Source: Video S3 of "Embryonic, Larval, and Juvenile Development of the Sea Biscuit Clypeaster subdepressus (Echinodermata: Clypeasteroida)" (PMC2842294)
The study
The authors collected adult sea biscuits in São Paulo, Brazil, obtained eggs and sperm by KCl injection, fertilized the eggs in filtered sea-water, and documented development from egg to juvenile with light microscopy and video. The abstract gives a rearing temperature of 26 °C.

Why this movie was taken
It is part of the basic description of fertilization and early development. The animals are wild-type and untreated, with no stain or fluorescent marker; contrast comes from differential interference contrast (DIC) optics, so brightness does not report any molecule. Single panel. A label in the first frame marks "sperm entry". Playback is accelerated and the speed changes: a faint label in the first frame seems to read 10x, and the last frame is labelled 625x. The shown frames have no clock or scale bar, and the real frame interval is not stated. Whether one egg is followed throughout is not stated.

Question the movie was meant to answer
What visible changes take place at the surface of the egg, inside it, and in its overall form after sperm entry, and how are they timed?

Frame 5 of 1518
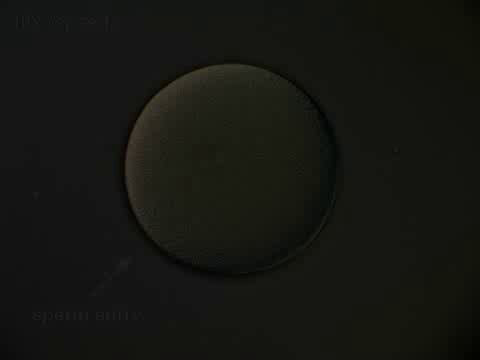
This is a single sea biscuit egg at the moment of fertilization, one large cell that must block further sperm and start dividing. In echinoids generally, the spawned egg has already finished meiosis and carries a haploid pronucleus. A thin vitelline layer lies against its plasma membrane, with thousands of cortical granules docked beneath and a jelly coat outside. Sperm fusion triggers a calcium wave from the entry point, and the granules secrete proteases, peroxidase and other material that detach, lift and harden the vitelline layer into the fertilization envelope. Inside, the sperm centrioles organize an aster that brings the pronuclei together before mitosis and cleavage. The movie tests how much of this sequence shows in an unlabelled egg: where the surface reaction begins, how it spreads, and when the interior and overall form change.

At present the egg still looks unreacted. It is round and smooth-edged, with evenly fine cytoplasm, and no envelope is clearly raised; the thin line along the margin opposite the marked entry site could be the vitelline layer or just DIC edge shading. The arrow marks where sperm entry occurs, but neither a sperm nor a fertilization cone can be resolved in this dim frame, and neither can a pronucleus.

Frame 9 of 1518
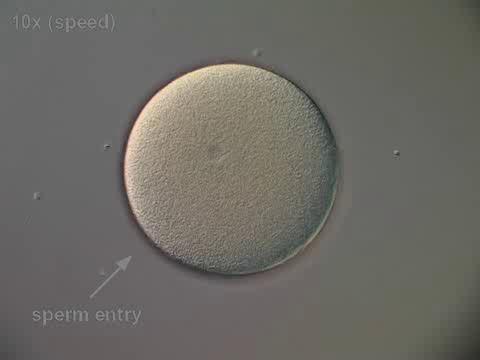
The egg has still not visibly responded to sperm: at the marked entry site its surface stays smooth and tightly bounded, with no fertilization cone or lifted envelope. Cortical granule release is therefore either not yet under way or too slight to see, which fits the lag of tens of seconds between sperm fusion and envelope lifting in other echinoids. The brightening is only the movie fading in. It now shows a uniformly fine-grained cytoplasm, probably packed yolk and other granules, and a small off-centre spot that holds its place. This spot could be the female pronucleus, though a surface dimple is possible, so the earlier failure to see a pronucleus may simply have reflected the dim image.

Small bodies around the egg are probably sperm. Some appear in different places from frame to frame, as swimming cells would, while two stay put and may be held in the jelly or stuck to the glass. None can be identified as the fertilizing sperm.

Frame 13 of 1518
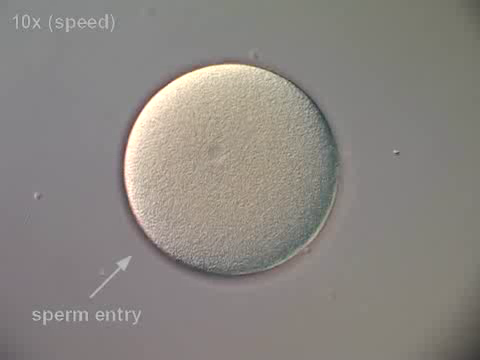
The egg is still in the quiet period before any visible surface reaction. Its margin at the marked entry site remains smooth, with no cone or lifted envelope, and its granular cytoplasm and off-centre spot are unchanged. The further brightening is still the fade-in. If playback runs at roughly 25 to 30 frames per second, 10x speed makes this interval only a second or two of real time, so the lack of response says little yet. In other sea urchins, membrane depolarization blocks extra sperm within seconds, and the calcium wave follows after a delay. Either could be happening here unseen, because DIC reports neither voltage nor calcium.

One small body beside the egg near the entry side is gone, and another now lies against the opposite margin, as expected if sperm are still swimming around the egg. Contact at that margin does not show a second fertilization.

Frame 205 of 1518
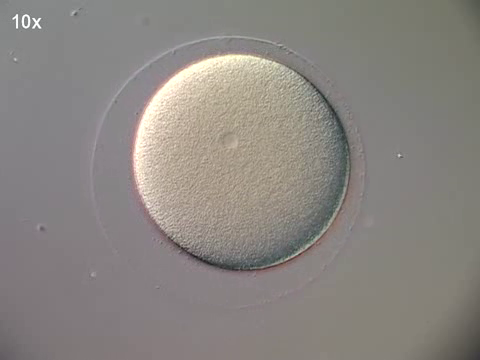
The egg has now raised its fertilization envelope. Lifting starts on the sperm-entry side, spreads around both flanks, and reaches the opposite margin last. That order is what a calcium wave triggering cortical granule release from the entry point would produce, though calcium itself is unseen. If playback is 25 to 30 frames per second, the separation takes roughly 20 to 30 seconds to encircle the egg, similar to calcium-wave crossing times in other sea urchins.

The envelope then keeps moving outward while the egg's diameter hardly changes, so the space grows by envelope expansion rather than egg shrinkage. In other echinoids, released granule material draws in water osmotically. The gap remains widest toward the entry side, probably because lifting began there. The envelope goes from beaded to a smoother, thinner line, perhaps as secreted proteins assemble into it and harden it.

The off-centre spot has sharpened into a round, clear disc, making the female pronucleus much likelier than a dimple; focus may contribute. No sperm aster or male pronucleus is visible.

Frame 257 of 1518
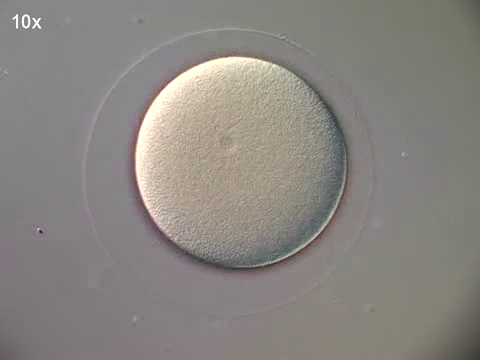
The fertilization envelope is still swelling away from the egg, now slowly and at about the same rate all around. Its diameter grows by roughly 6% while the egg's stays constant through most of the interval, so the perivitelline space widens on every side. This fits continued osmotic water uptake by secreted granule material, with the still-forming envelope stretching. The egg remains off-centre inside it, so the wider gap toward the entry side persists from the initial lifting.

Inside, the pronucleus keeps its place and shape until the end. It then abruptly blurs into a less distinct spot, while the egg margin becomes smoother and the egg looks about 2% smaller. Because these changes come together, a focus shift or dissolve between clips is likelier than pronuclear movement, egg contraction or envelope-linked surface remodelling. No aster or male pronucleus can be identified.

One nearby small body shows a thin trailing filament, strengthening its identification as a sperm; it remains outside the envelope.

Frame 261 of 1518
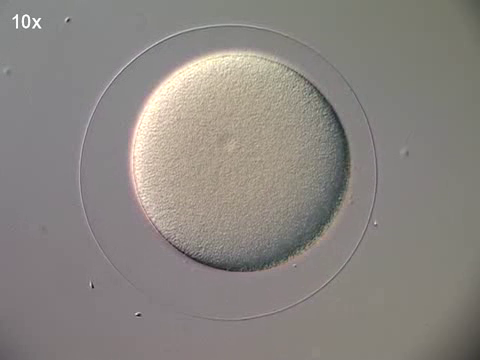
The egg has not measurably advanced here, which is expected because only a second or two of real time probably passes at 10x. Its outline and the fertilization envelope both look about 3% larger, but they enlarge together and within one frame as the envelope sharpens and the egg edge softens, so this is refocusing rather than swelling. The egg's apparent shrinkage in the last note was therefore a focus effect. The pronucleus keeps its position, clearing briefly and then fading again, so its blurring is not evidence of migration or nuclear breakdown.

The envelope now appears as a thin, smooth, evenly rounded shell, consistent with secreted proteins having been incorporated into it, though hardening itself cannot be seen. Several probable sperm lie outside, one apparently against the envelope. On the flank opposite sperm entry, the egg has a finely granular fringe; elongating microvilli and secreted hyaline material could produce this, but so could defocus. No aster is visible.

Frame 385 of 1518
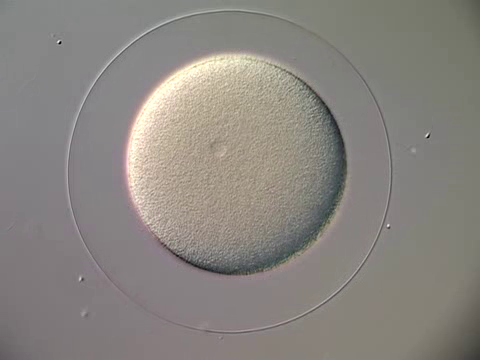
The fertilization envelope is still being pushed outward, so it has not yet become rigid: it widens by about 9%, gradually slowing, while the egg's diameter stays constant. That enlarges the perivitelline space by roughly half, probably through continued osmotic water entry. A probable sperm touching the envelope's outer face rides outward with it, kept away from the egg surface.

The egg shifts toward the entry side, evening out the initially lopsided gap. It may be settling more centrally as the envelope loosens from it, but slow drift is possible.

Inside, the pronucleus becomes clearer and moves steadily relative to the egg, by about 3% of its diameter, roughly toward the entry side. Its shading is the reverse of the egg's, as expected for a yolk-free nucleus of lower refractive index. This could be the start of female pronuclear migration toward the sperm aster, but no aster or male pronucleus is visible, and slight egg rotation would look similar.

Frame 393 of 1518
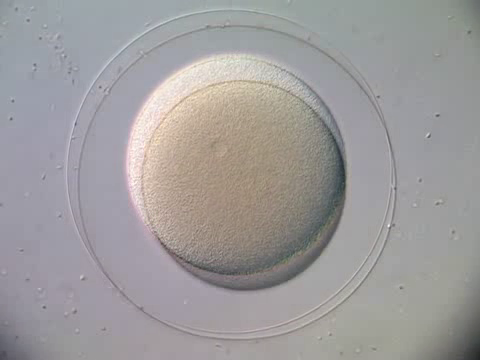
The system shows no real advance here. The doubled outlines come from a dissolve between clips, not from a second envelope, a shed membrane layer or a dividing egg. The first egg, its envelope and its pronucleus stay exactly in place and fade, while a second egg and envelope emerge at fixed positions, slightly offset.

The incoming egg is already activated: it is undivided, round, and lies inside a fully raised, thin envelope. Its egg and envelope are both only about 3–5% smaller than the outgoing pair, so their proportions nearly match. This could be the same egg recorded later or a different one, and the real time skipped is unknown. Many more small bodies now surround it, probably sperm, with several against the envelope's outer face, where a completed block would hold them.

The visible pronucleus belongs to the outgoing clip, so its fading says nothing about pronuclear fusion. Nor can the slow pronuclear shift suggested earlier be followed across this cut.

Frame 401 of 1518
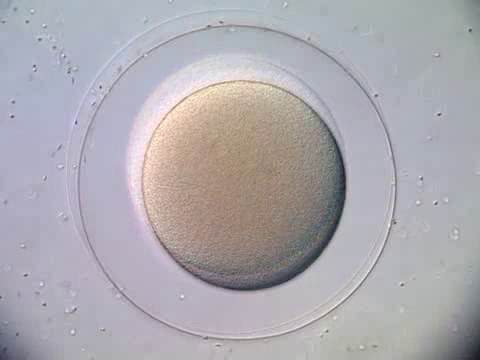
The incoming egg is one undivided cell that has completed its surface reaction, and it shows no further development here; the cut is still resolving, so the fading of the first egg and its pronucleus is not nuclear breakdown. The new egg lies near the middle of a thin, smooth, continuous envelope, with a wide space on every side. Neither outline changes, so swelling is not detectable over this short interval.

As the old image clears, the new cytoplasm is mostly evenly granular, but faint fine streaks run inward from one flank. They are probably a young sperm aster still near the cortex, its microtubules lining up the granules. On the other side of the centre, a faint irregularity holds its place and could be the female pronucleus, slightly out of focus. If so, this egg is at an early stage, with the pronuclei still apart; no spindle can be recognised.

Outside, some small bodies shift position while one cluster stays put, suggesting drifting or swimming sperm among others stuck in place. One lies over the perivitelline space, but it may be above or below the envelope, so it does not show a failed block.

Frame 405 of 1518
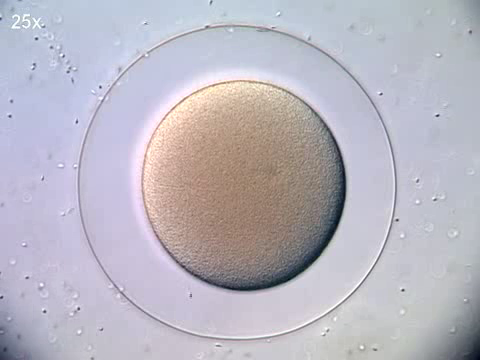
The egg remains a single activated cell with no detectable development over this short step, about 3–4 seconds of real time if the 25x label applies and playback is 25–30 frames per second. Its outline and the envelope's both stay fixed. The envelope is about one and a half times the egg's diameter, so if both are roughly spherical, the perivitelline fluid occupies some two to three times the egg's own volume. That is plausibly the product of the earlier osmotic water uptake.

With the previous clip gone, both internal features persist, so they belong to this egg. Faint streaks converge inward from one flank, as expected of a sperm aster that has only begun to grow beneath the cortex. The irregularity on the far side of the centre lacks a clear boundary and no rays reach it. It is probably the female pronucleus, not yet captured by the aster, so the pronuclei have probably not met.

The small body over the perivitelline space changes position and sharpness, or is replaced by another. This suits a sperm or particle moving above or below the envelope better than one trapped inside.

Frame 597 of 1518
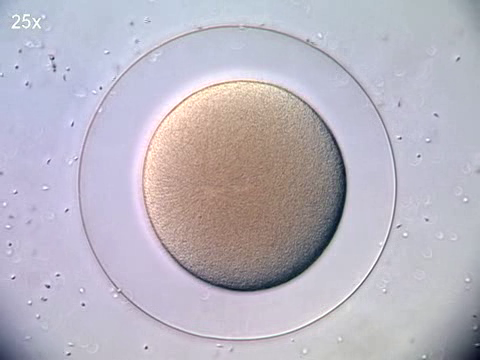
The egg is now bringing its pronuclei toward each other. The sperm aster becomes plain: fine streaks in the granular cytoplasm fan in from one flank toward a smoother patch, which shifts inward by about 8% of the egg's diameter as the streaks become clearer. Growing astral microtubules probably align the granules and exclude them from the aster's core, and their pushing or pulling moves it inward.

The small irregularity on the far side stays nearly still at first, then moves about 15% of the egg's diameter toward the aster, most of it within about one minute, before slowing. This makes it very probably the female pronucleus. In other sea urchins it is captured by astral microtubules and presumably carried by dynein, although that has not been tested directly [PMC7072840]. At the end it is still a separate spot, its middle about 15% of the egg's diameter from the aster core, so the pronuclei have approached but not visibly met. At the labelled speed, the interval lasts roughly three minutes.

The envelope and egg keep their size, so swelling has effectively finished, while several probable sperm remain held at the envelope.

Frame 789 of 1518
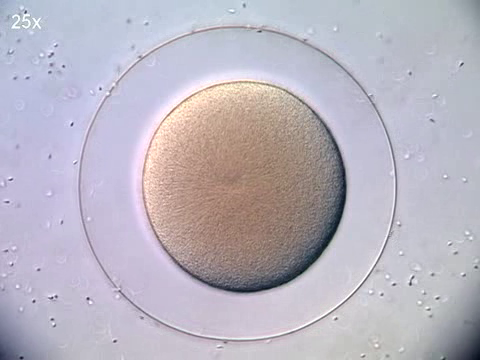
The egg completes the approach of its pronuclei while the sperm aster grows from a one-sided fan into a nearly cell-wide array. Streaks that ran mainly through the entry flank now radiate around a central smooth patch and reach into the far half, where the cytoplasm had looked evenly granular. Astral microtubules probably lengthen outward and line up the yolk granules between them. In other sea urchins, forces on such an array help centre it; here the core moves inward by only about 6% of the egg's diameter and stays slightly off-centre toward the entry flank.

The probable female pronucleus begins as a separate spot beside the core. The gap narrows, largely because the aster core keeps moving toward it, and after roughly one and a half to two minutes the two can no longer be told apart. A single soft patch remains at the centre of the rays. This is the probable meeting with the tiny male pronucleus, but fusion itself is not resolved. No second pole or spindle is visible, so mitosis has not visibly begun. At the labelled speed the interval takes roughly three minutes.

The egg and envelope keep their size. Several nearby probable sperm drift together, suggesting passive transport by fluid rather than individual swimming.

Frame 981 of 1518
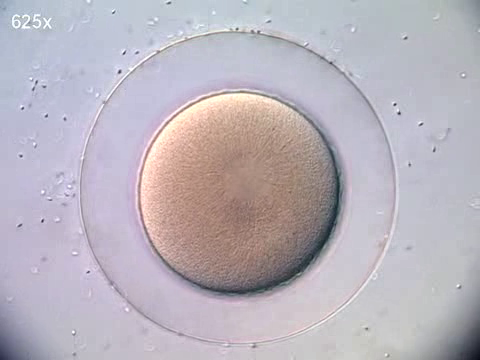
The egg has left the sperm-aster phase and is reorganising its centre, probably for mitosis. At the slower playback speed the long astral streaks persist. After the jump to 625x they fade, leaving an elongated smooth patch nearer the egg's centre. This widens into a rounded, granule-poor area about a fifth of the egg's diameter, with fine rays around it by the end. That sequence suggests sperm-aster microtubules disassembling and a new array forming; in other sea urchins this passes through a "streak" stage around the fused nucleus. The darker spot beside the clear area could be part of a bipolar figure, but no chromosomes, spindle or nuclear breakdown can be resolved. The 625x portion covers roughly 45–50 minutes.

A thin, wavy layer also becomes distinct just outside the egg, very probably the hyaline layer, assembled from cortical-granule protein around the microvilli. The egg looks a few percent smaller, possibly through rounding or focus, while the envelope keeps its size. No furrow is visible.

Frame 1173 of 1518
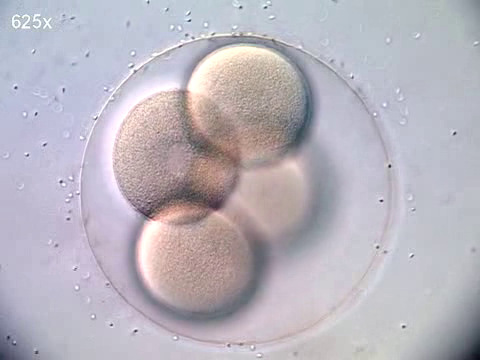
The embryo completes its first two cleavages, going from one cell to two and then four without growing. The first furrow appears as paired notches on opposite sides of the egg and cuts through in roughly four minutes at the labelled speed. It runs across the line joining the earlier clear area and darker spot, which strengthens their reading as poles of a mitotic figure. An actomyosin ring probably drives the constriction. The wavy hyaline layer stands away from the surface beside the notch as the halves round up.

About 35–40 minutes later both cells divide, their furrows starting within about a minute of each other, so their cycles are nearly synchronous. Just before this, the clear patch in the sharper cell stretches obliquely, and its daughters separate along that axis. This is probably the mitotic apparatus excluding yolk, with the furrow set midway between its poles.

The four cells are similar in size, each about 60% of the egg's diameter, as expected when one volume is split in four; apparent differences largely reflect depth. They round up, and the patch contracts to a compact, clear spot, probably a re-formed interphase nucleus. The envelope keeps its size and encloses the loosely packed cells.

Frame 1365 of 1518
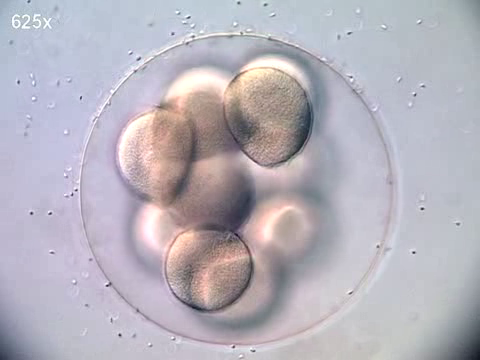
The embryo goes through two more rounds of cleavage, separated by a long pause. Four cells become at least seven, almost certainly eight with one hidden; these then hold their arrangement before several divide again, nearly together. At the labelled speed, roughly 40–50 minutes separate the rounds, while the burst of shape change in each is over in about 5 minutes. Much of the pause is probably DNA replication and spindle assembly, with no growth between divisions.

Just before the second round, fine streaks radiate around the centre of one cell, probably an aster or spindle viewed nearly end-on. Its smaller daughters then lie one above the other, as division along the viewing axis predicts. About ten cells are now distinguishable, so a full sixteen cannot be confirmed. One cell on the flank looks notably small. In other echinoids, the fourth cleavage makes micromeres at the vegetal pole [PMC6706577], but overlap and focus leave that identity open.

The envelope stays constant in size and keeps the loosely joined cells together.

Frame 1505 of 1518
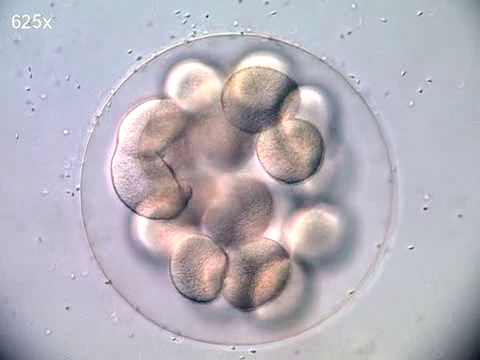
The embryo pauses, then divides again, probably its fifth cleavage, but the round is now visibly staggered. The cells hold their arrangement for roughly 30–40 minutes at the labelled speed, making nearly an hour since the previous round. Division then spreads through the sharply focused cells over about 15 minutes, whereas in the previous rounds the visible divisions were over in about 5. Differences in cycle length between blastomeres probably explain this, though stress on this embryo cannot be excluded. The daughters that separate fully are about a third of the egg's diameter, closer to the 32-cell than the 16-cell size, although only about fifteen cells can be distinguished.

Cleavage furrows are plain. The cell opposite the large flank cell pinches first and its daughters round up. A third cell follows, notching and then separating. The large flank cell is last, by about 10 minutes: it lengthens, bends and is cleft deeply from its inner side into two lobes that remain broadly joined. An actomyosin ring probably constricts each furrow as new membrane is added.

The cells spread around a paler middle within the unchanged envelope. In other echinoids, cells attached to the hyaline layer come to enclose a blastocoel, but central cells still overlap here, so no cavity is established. Micromeres remain unidentified.

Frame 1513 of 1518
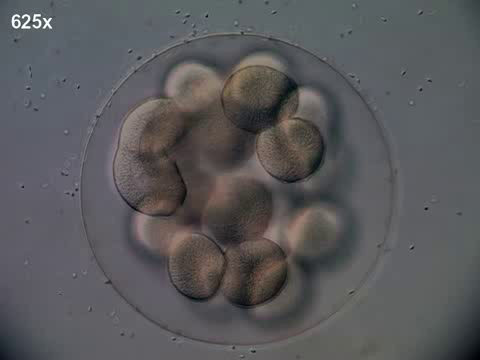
The embryo is settling after its latest cleavage round, and no new division begins. At the labelled speed this spans only about three minutes, far less than the pauses of half an hour or more seen earlier. The flank pair changes most: a small pointed projection on its inner edge draws back within a minute or two, and the outer indentation between the daughters becomes shallower, leaving a smoother, bean-shaped pair. The cortex is probably relaxing after constriction while the daughters flatten against each other; in other echinoids, newly divided cells commonly round up and then press together again. A partly regressed furrow or slight rotation could look similar, and the boundary between the two lobes is not resolved.

The other sharply focused cells keep their shapes, shifting only slightly. The envelope holds its size, and probable sperm remain along its outer face. The darkening is the movie's fade-out. The record therefore ends in cleavage, before a blastocoel, micromeres or hatching can be shown.

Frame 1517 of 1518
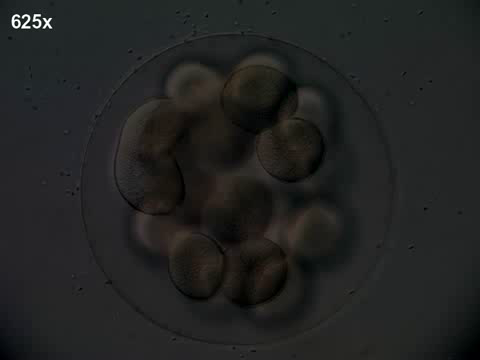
The embryo stays in the pause after its latest cleavage round, with no new furrow or division in the roughly one and a half minutes of real time that pass at the labelled speed. The flank pair still settles slightly: its outer margin is now almost evenly curved, while the notch on its inner side persists. This continues the probable cortical relaxation and pressing together of the daughters, though slight rotation remains possible, and the boundary between them is still not resolved. The other cells and the envelope hold their shape, and the darkening is only the fade-out.

DNA replication may already be under way, but DIC cannot show it. Overall, the movie shows envelope lifting within tens of seconds, then aster growth and probable pronuclear meeting over minutes. Cleavages follow about 35–60 minutes apart, nearly synchronous through the fourth round and staggered in the fifth, with brief shape changes separated by long pauses. The unknown time skipped at the cut leaves the delay from sperm entry to first cleavage unmeasured.

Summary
A sea biscuit egg turns sperm entry into a surface barrier, a meeting of pronuclei, and division without growth. Times assume playback at 25–30 frames per second. In the 10x clip, the egg shows no surface reaction for at least about 25 seconds. The fertilization envelope then lifts from the sperm-entry side and encircles the egg in roughly 20–25 seconds, as a calcium-triggered wave of cortical granule release would predict. It swells for another minute or more, probably by osmotic water entry, while the egg keeps its size. After a cut, an activated egg, the same or another, already has a young sperm aster near one flank, which grows for more than six minutes at 25x. The probable female pronucleus nears the aster core in the first three minutes and merges with it in the image after four to five. At 625x, the aster fades and a new clear mitotic area forms. The first furrow cuts through roughly 55–60 minutes after the aster is first seen, if no time is skipped at the speed change. Four rounds are nearly synchronous, about 35–50 minutes apart. A probable fifth follows after nearly an hour and is staggered, about three hours after the first, all inside an unchanged envelope. Calcium, microtubules and DNA were not seen.

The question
The movie answers this partly. Surface changes are clearest: frames 13–205 bracket envelope lifting, which starts beside sperm entry, and frames 205–385 show continued swelling. A probable hyaline layer appears by frame 981. Interior changes are fairly clear: the aster and pronuclear approach in frames 405–597, aster growth and the apparent pronuclear meeting by 789, and reorganisation by 981. Pronuclear fusion, nuclear breakdown and chromosomes remain unresolved. Overall form is clear through four cells, with the first two rounds of furrows visible (frames 981–1173), but overlap makes later counts uncertain (frames 1365–1517). Timing within clips is approximate, and the cut near frame 393 leaves the delay from sperm entry to first cleavage unmeasured.

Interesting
First, the blastomeres stay nearly spherical and touch over small areas (frames 1173 and 1517). Early cells may adhere weakly, relying on hyaline layer and envelope to stay together, or this embryo may have a loosened hyaline layer. The looseness is clear, its cause uncertain. Comparing sibling embryos with hyalin labelled, and with calcium or envelope removed, would test this.

Second, the envelope widens about 9% more after fully separating (frames 261–385), while the egg drifts toward its centre. This suggests hardening lags lifting. I am confident of the expansion, less of the cause. Blocking ovoperoxidase or raising external osmolarity with impermeant colloid should change the final size.

Third, the last round loses synchrony: one large flank cell divides about 10 minutes after the first cells, and its daughters stay broadly joined (frames 1365–1517). The delay is clear. Whether it reflects lineage-specific timing, incomplete cytokinesis or a stressed embryo is not; confidence in any cause is low. Three-dimensional imaging of membrane and histone reporters, longer and in several embryos, would separate these and locate any micromeres.

